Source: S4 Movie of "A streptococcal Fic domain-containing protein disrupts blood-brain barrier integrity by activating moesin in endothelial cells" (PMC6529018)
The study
The authors study BifA, a Fic domain-containing protein of the bacterium Streptococcus equi subsp. zooepidemicus, which can cause meningitis. They test what the protein does in infected mice and on cultured monolayers of human brain microvascular endothelial cells (hBMEC), a tissue culture model of the blood-brain barrier.

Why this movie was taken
It belongs to a live-imaging set in which hBMEC monolayers receive purified BifA, BifA H247A or medium only (mock, DMEM). Here the protein is BifA H247A, with one histidine in the Fic domain substituted; the equivalent change ablates catalytic activity in other Fic proteins. Cells were grown 7–9 days to confluence, then protein was added at 10 µg/ml, at 37°C in 5% CO2. Single greyscale panel between black side bars, 20× objective, no fluorescent marker. The red number at upper left is time in minutes (0 to 316); the methods state 30 s intervals for 300 min, so the file is probably subsampled. Scale bar 50 µm.

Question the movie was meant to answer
Does the appearance of the cells and of the contacts between them change over time after BifA H247A is added, and if so when and where?

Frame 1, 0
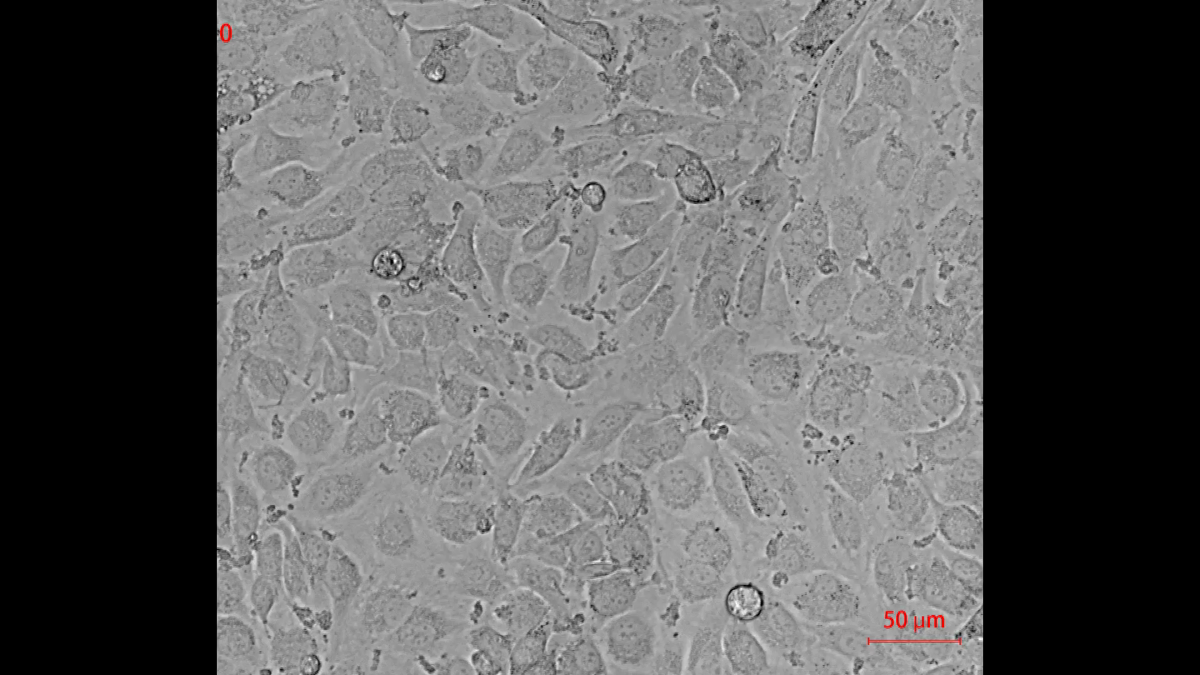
Human brain microvascular endothelial cells form the inner wall of brain capillaries. In the body, tight and adherens junctions, anchored to cortical actin, seal their borders and limit leakage between blood and brain. Cells pulling on those junctions through actomyosin, or losing adhesion, can open the barrier. Fic enzymes typically use a conserved histidine as a catalytic base to transfer AMP or a related group onto target proteins. BifA H247A should therefore be catalytically impaired, and the movie asks whether adding the protein without that activity disturbs the monolayer.

At the start the endothelium is spread and essentially continuous. Flat, polygonal to spindle-shaped cells lie side by side, with oval nuclei, distinct nucleoli and granular, probably organelle-rich cytoplasm around them. The smooth areas between cell bodies are probably thin peripheral cytoplasm rather than bare gaps, and bright borders mark only some contacts, where thickness changes. Without a junction marker, the image reports cell shape and apposition, not whether the junctions are sealed. A few cells are round and refractile, either entering division or detaching and dying, and small granular clumps, probably cell debris, sit among the cells. These features are the baseline and cannot be attributed to the protein.

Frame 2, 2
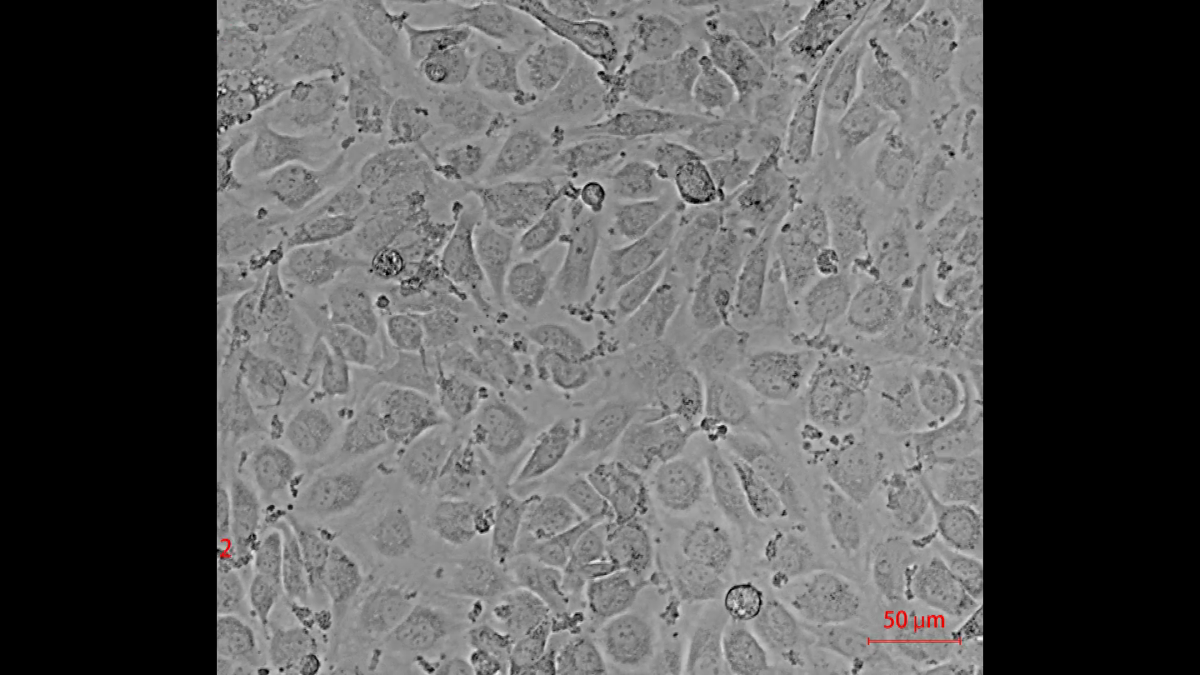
The endothelial monolayer holds its shape through the first two minutes. The cells keep their outlines, neighbours and spread area, and no space opens between them. The smooth, thin regions around the cell bodies are also unchanged, with no edges pulling back across them. The darker cell bodies and crisper nucleoli come with a similar shift across the whole field, so they probably reflect a small change in focus rather than cytoplasm condensing or cells thickening.

The large rounded cells stay round and in place, with no furrow, respreading or detachment, so this interval does not settle whether they are dividing or dying.

In other endothelia, a fast agonist such as thrombin can start actomyosin contraction within minutes through calcium and RhoA. Nothing that abrupt is visible here, but two minutes is too short to exclude a slower response, such as one requiring protein uptake. Junctional leakiness without a shape change would also go unseen.

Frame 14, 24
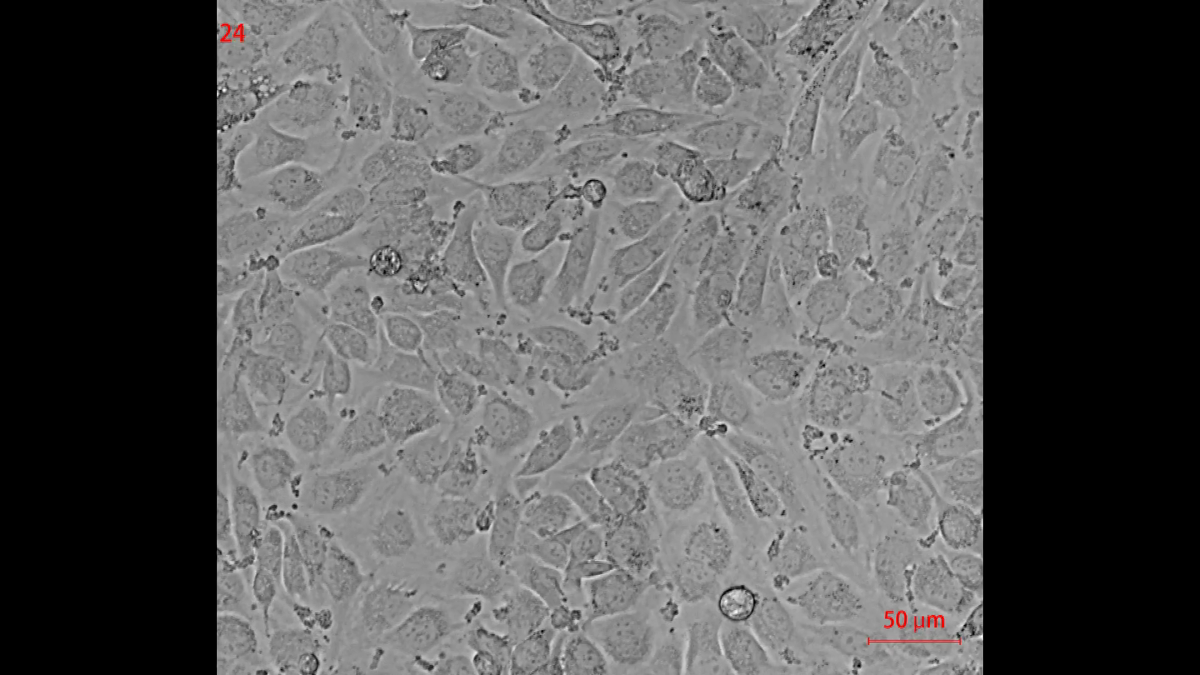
The endothelial sheet stays cohesive through 24 minutes while individual cells make small, local adjustments. Some cell bodies in the left half become slightly more compact or oval, and others shift a little against their neighbours, with no common direction. Thin cytoplasm still fills the spaces around them, and no gap opens or widens. This fits the routine turnover of actin and adhesions in a living confluent monolayer. Coordinated actomyosin contraction would probably make many cells shorten together and pull their borders apart, which is not seen. The fast, thrombin-like response now looks less likely, though a slower one and leakage without shape change remain open.

The most refractile round cell, low in the field, drifts slightly but neither cleaves nor respreads. Division is still possible, since mitotic rounding can last this long in cultured cells. The large oval cell above centre loses some of its crisp outline, perhaps because it is flattening or tilting, but its fate is unclear.

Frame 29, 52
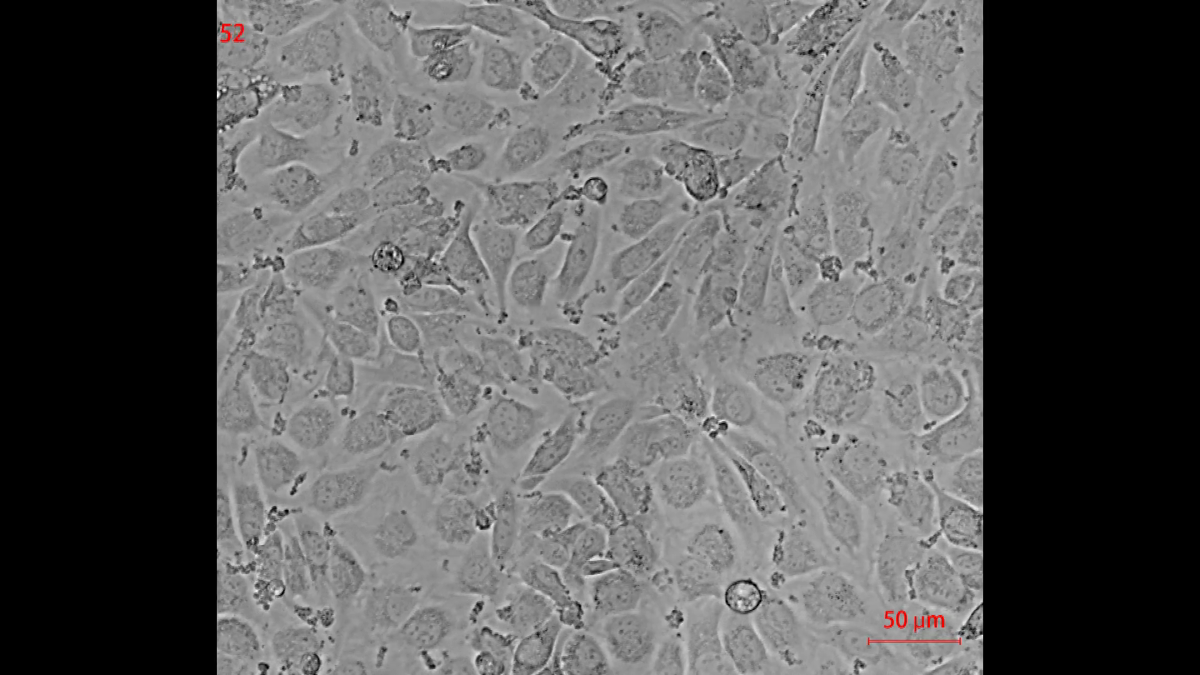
One endothelial cell at the lower left probably dies by apoptosis, while the sheet around it stays joined. The spindle cell with a long tail shrinks at about 26 minutes and is a cluster of round blebs by 28; a large bright vesicle then bulges from the cluster from about 39 minutes. In apoptosis, caspase-cleaved ROCK1 drives actomyosin contraction that makes the membrane bleb (PMC11139034), which would suit this abruptness, although no death marker confirms it. The cell directly above keeps its outline, and thin cytoplasm still seems to surround the remains, so no gap spreads. A single death this early cannot be attributed to BifA H247A without the mock movie.

Elsewhere cells slowly remodel their edges. Near the vacuolated round cell, the triangular cell becomes more sharply outlined, and the granular clump beside it stretches into a strand along that edge, probably debris carried by moving membrane and cortical actin. With no field-wide shortening, this looks more like basal motility than coordinated contraction.

The large refractile cell drifts without a furrow. At more than 50 minutes rounded, ordinary mitosis is less likely, but delayed mitosis remains possible.

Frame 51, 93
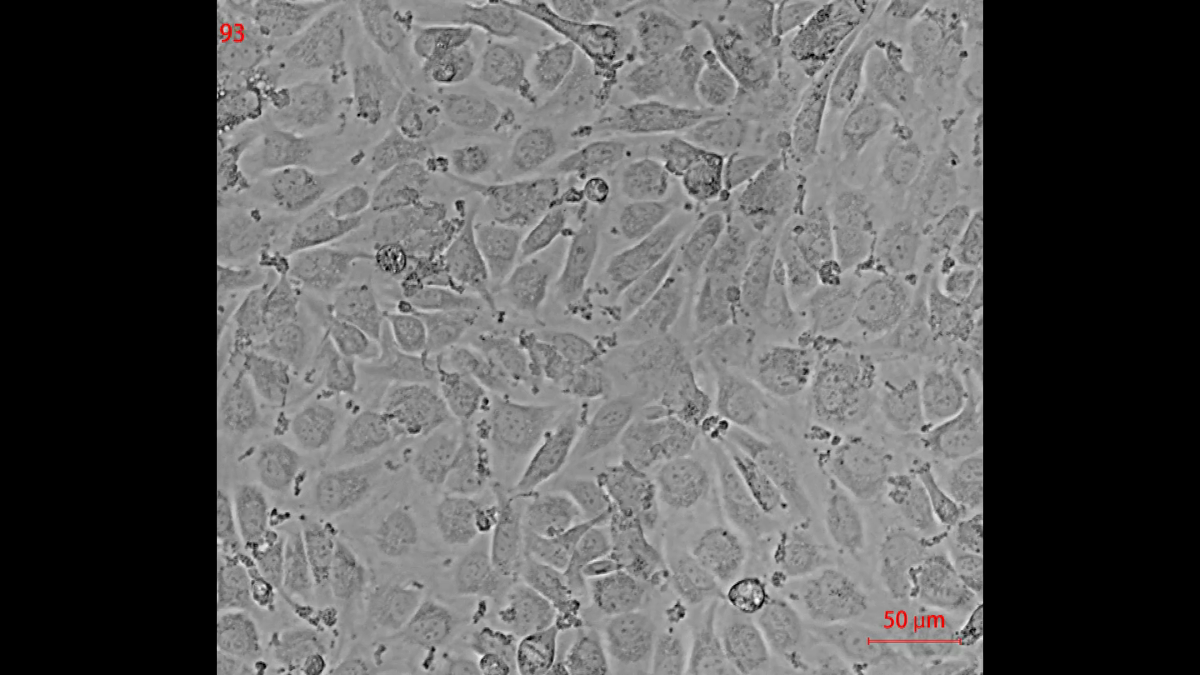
The endothelium is still exchanging contacts cell by cell rather than contracting as a sheet. Right of the triangular cell, a neighbour loses its long tail within roughly ten minutes and becomes compact. This fits release of rear adhesions followed by actomyosin recoil. The oval cell beside it then broadens toward the vacated area, so the monolayer probably compensates by spreading. Near the right edge, another cell narrows to a stalk, a more marked local retraction. Smooth, probably thin cytoplasm still surrounds these cells, and no gap spreads outward.

At the lower edge, a cell rounds up with a bar across its interior, probably a metaphase plate. If so, part of this endothelium is still cycling, and rounding alone is not evidence of injury.

The large refractile cell loses its circular outline and pushes out a blunt point on one side without a furrow, which could be blebbing or attempted reattachment. Scattered retractions do not distinguish normal motility from a weak effect of BifA H247A.

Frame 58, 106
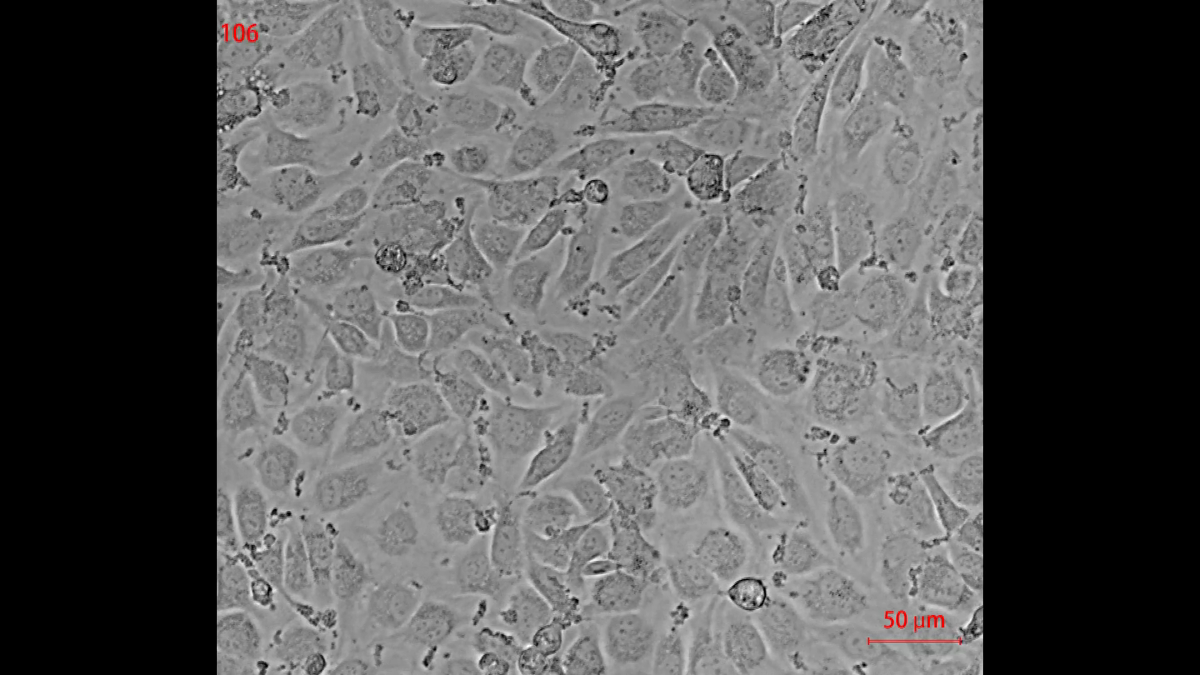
The endothelium completes at least one cell division while staying joined. The rounded cell at the lower edge keeps its bar until about 101 minutes, then elongates, pinches and becomes two smaller round daughters pressed together by 106. This confirms the metaphase reading. Anaphase spindle forces and then an actomyosin contractile ring probably drive this step, which takes only about five minutes, as is usual in cultured cells. This cell can therefore still satisfy its spindle checkpoint and assemble a working cortex in the presence of BifA H247A.

The triangular cell draws in its lower tail, and the neighbour to its right becomes more angular and spread, which continues the local exchange of contacts. Near the upper centre, a dark cell becomes rounder and more sharply bounded, probably by losing adhesion. The large refractile cell keeps its blunt point without dividing, so arrest or early death now looks more likely than ordinary mitosis. No gap widens around any of these cells, though junction permeability remains untested.

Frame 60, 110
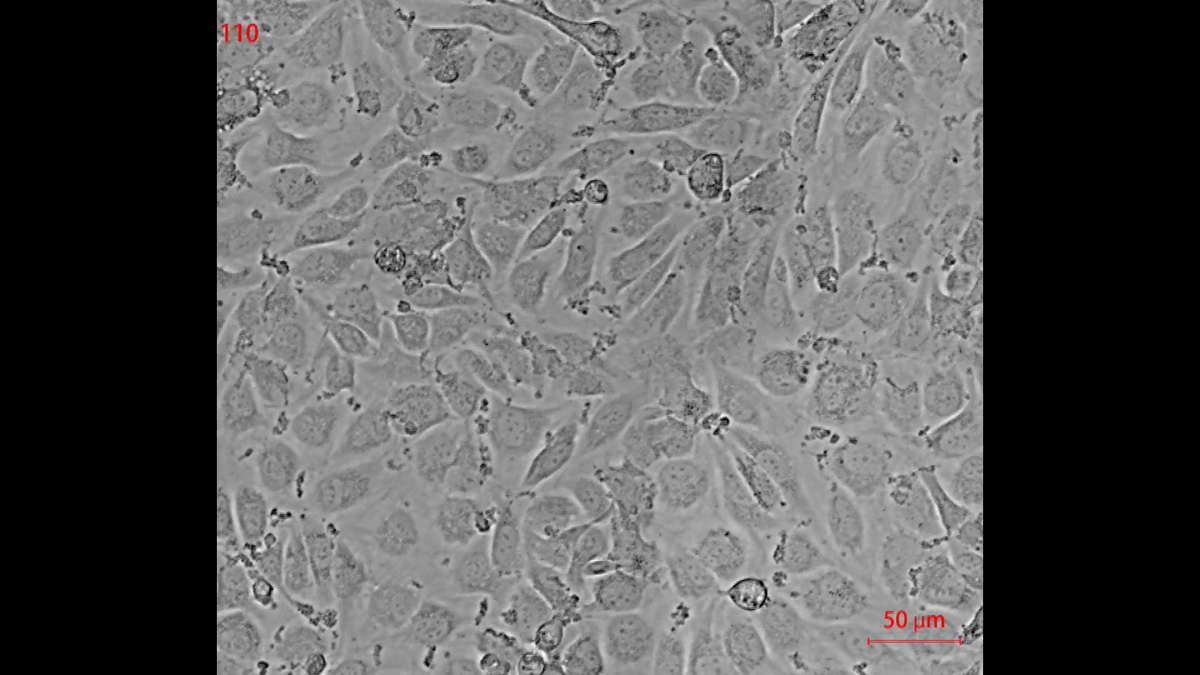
The two daughter cells at the lower edge begin to move apart after cleavage. Pressed together at 106 minutes, they are less tightly apposed by 110, and the upper one is slightly longer than it was. Both are still rounded and have not yet respread. This early post-mitotic stage probably reflects relaxation of the mitotic cortex before new matrix adhesions form, and their reattachment would be a useful test of adhesion in the presence of BifA H247A.

The dark cell near the upper centre continues to round up. Its outline becomes smoother and taller, and a paler rim now surrounds part of its dense interior. The cell could be preparing for mitosis, or losing adhesion and blebbing as it dies; no chromosome plate is visible to decide.

The rest of the endothelium, including the triangular cell and its neighbours, hardly changes in these four minutes. No gap opens, so visible remodelling remains confined to single cells.

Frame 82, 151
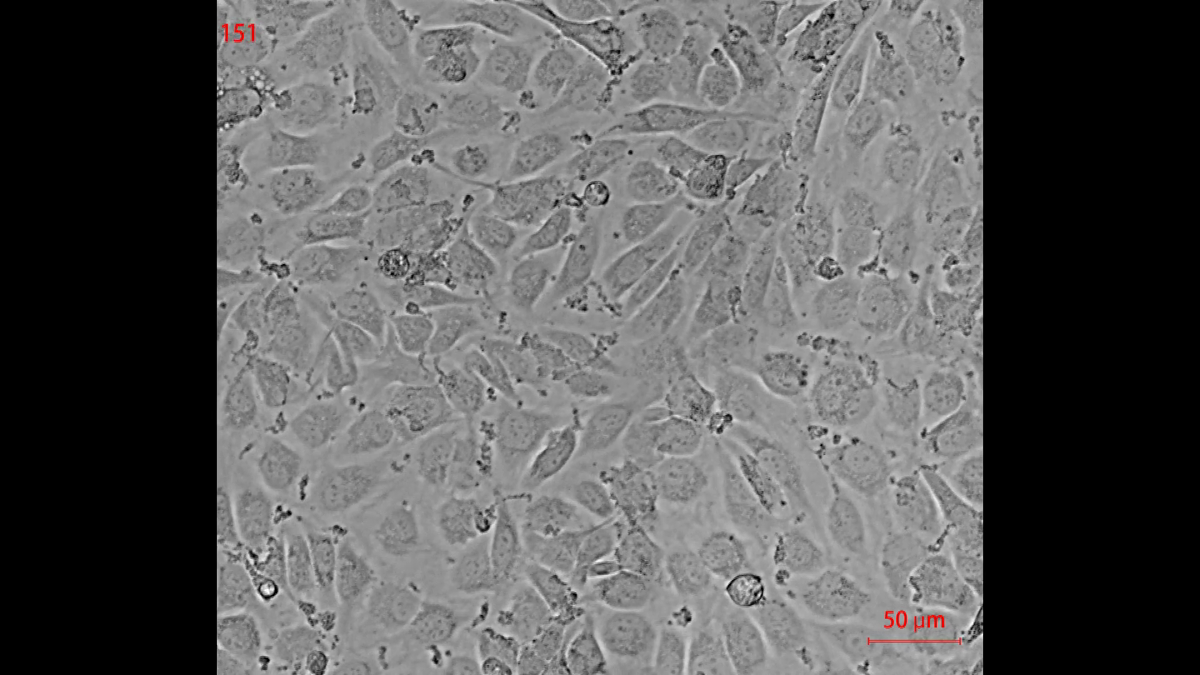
The endothelium passes the adhesion test set by the division: the upper daughter has flattened by about 125 minutes and the lower one by about 133, and by 151 both are granular cell bodies among their neighbours. Respreading within about half an hour of cleavage implies that, with BifA H247A present, these cells can still rebuild matrix adhesions and push out actin-rich edges. Other cells also spread: the cell near the right edge that had thinned to a stalk broadens again, so its retraction was reversible.

The dark cell near the upper centre stays rounded for most of the interval, then becomes lower and more angular without dividing, which argues against mitosis and suggests partial reattachment. The large refractile cell shortens its point to a blunt cone but does not lose it, and shows no furrow, so arrest or early death remains likelier than division.

Below the centre, a granular strip resolves into two cell bodies joined by a narrow neck, probably neighbours rearranging their overlap. No gap opens, and retraction is balanced by spreading, consistent with ordinary turnover.

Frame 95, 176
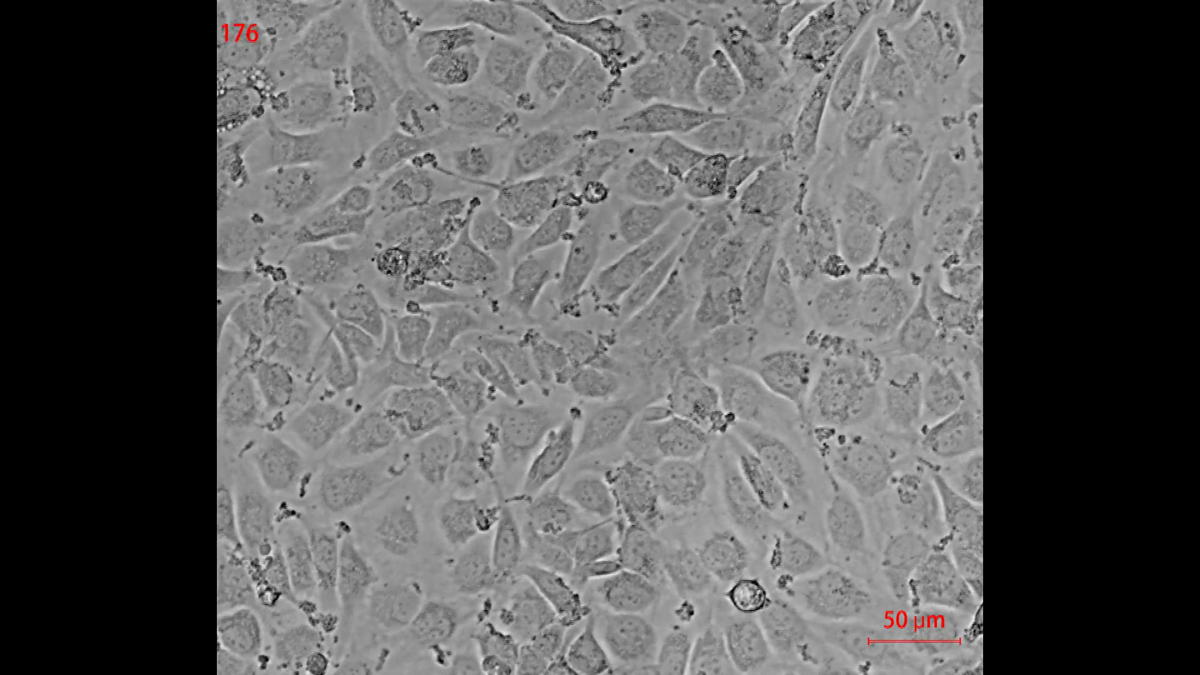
The endothelium keeps remodelling cell by cell, and nearly three hours after BifA H247A was added it still shows no coordinated contraction. The triangular cell gradually draws its upper end into a narrower, concave-sided extension, still tethered near the debris strand. To its right, an oval neighbour tapers into a tail at its lower end. Both shapes probably reflect actomyosin tension pulling cell edges inward between surviving adhesions. Thin cytoplasm still seems to span the space around them, and no gap spreads.

The dark cell near the upper centre loses more of its rounded, pale-rimmed outline and settles into an angular shape against its neighbours, strengthening the case for reattachment. The large refractile cell remains round without a furrow; after this long, arrest or death is more likely than a normal division.

Two small refractile bodies, one above the centre and one at the lower left, shrink or darken. They are probably dying-cell remnants collapsing, although focus may contribute. Such isolated loss does not indicate a sheet-wide toxic response.

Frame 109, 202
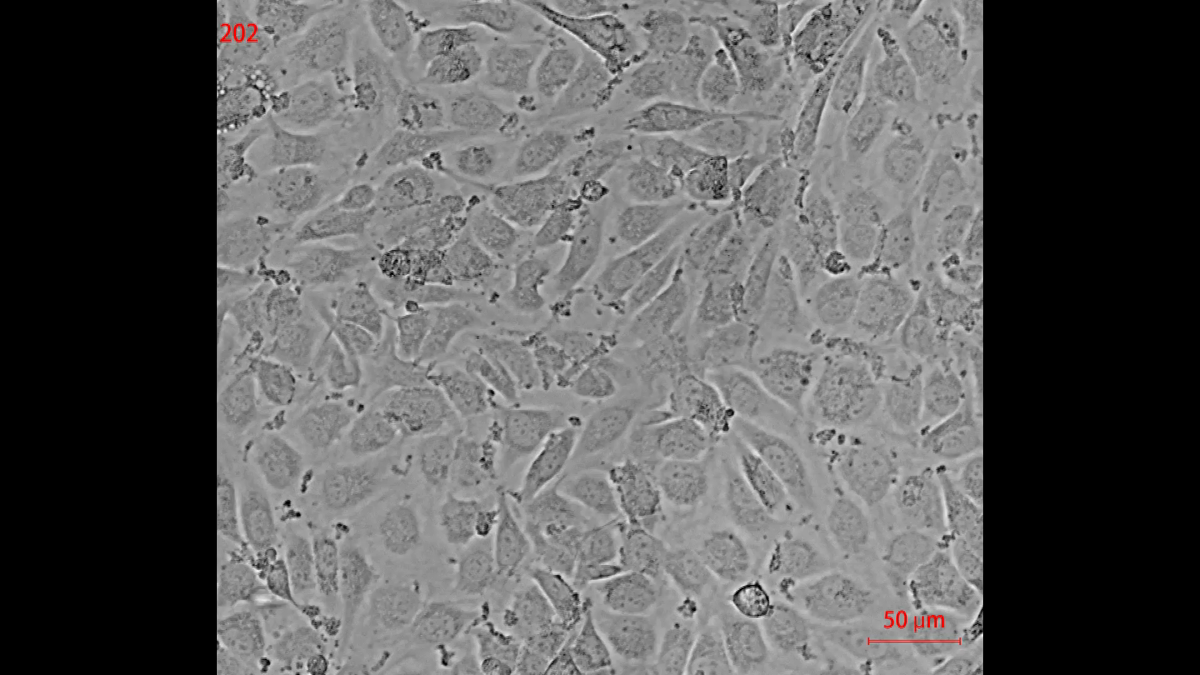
The endothelium keeps trading tension for spreading, one cell at a time. The triangular cell lets its upper extension go: the narrow, concave-sided process tethered near the debris strand fades between about 185 and 196 minutes, and the cell ends as a compact, rounded polygon. This probably reflects adhesion release at the tip followed by actomyosin recoil. The oval cell beside it broadens toward the vacated side, while the tapering neighbour farther right loses its tail and becomes waisted. No gap is left between them, so the exchange of territory still looks balanced.

At the lower left, the remnant of the cell that blebbed near 28 minutes comes loose at about 198 minutes and begins to drift away, blurred by its motion. The living neighbour that it had partly covered stays attached, darkens and tapers into a thin tail reaching the debris clump. The dead cell is therefore shed into the medium without a hole being visible where it lay, probably because spread neighbours already covered the matrix there.

The large refractile cell becomes slightly oval and darker along one side, still without a furrow, which fits deterioration better than division. More than three hours after BifA H247A was added, no field-wide retraction is visible.

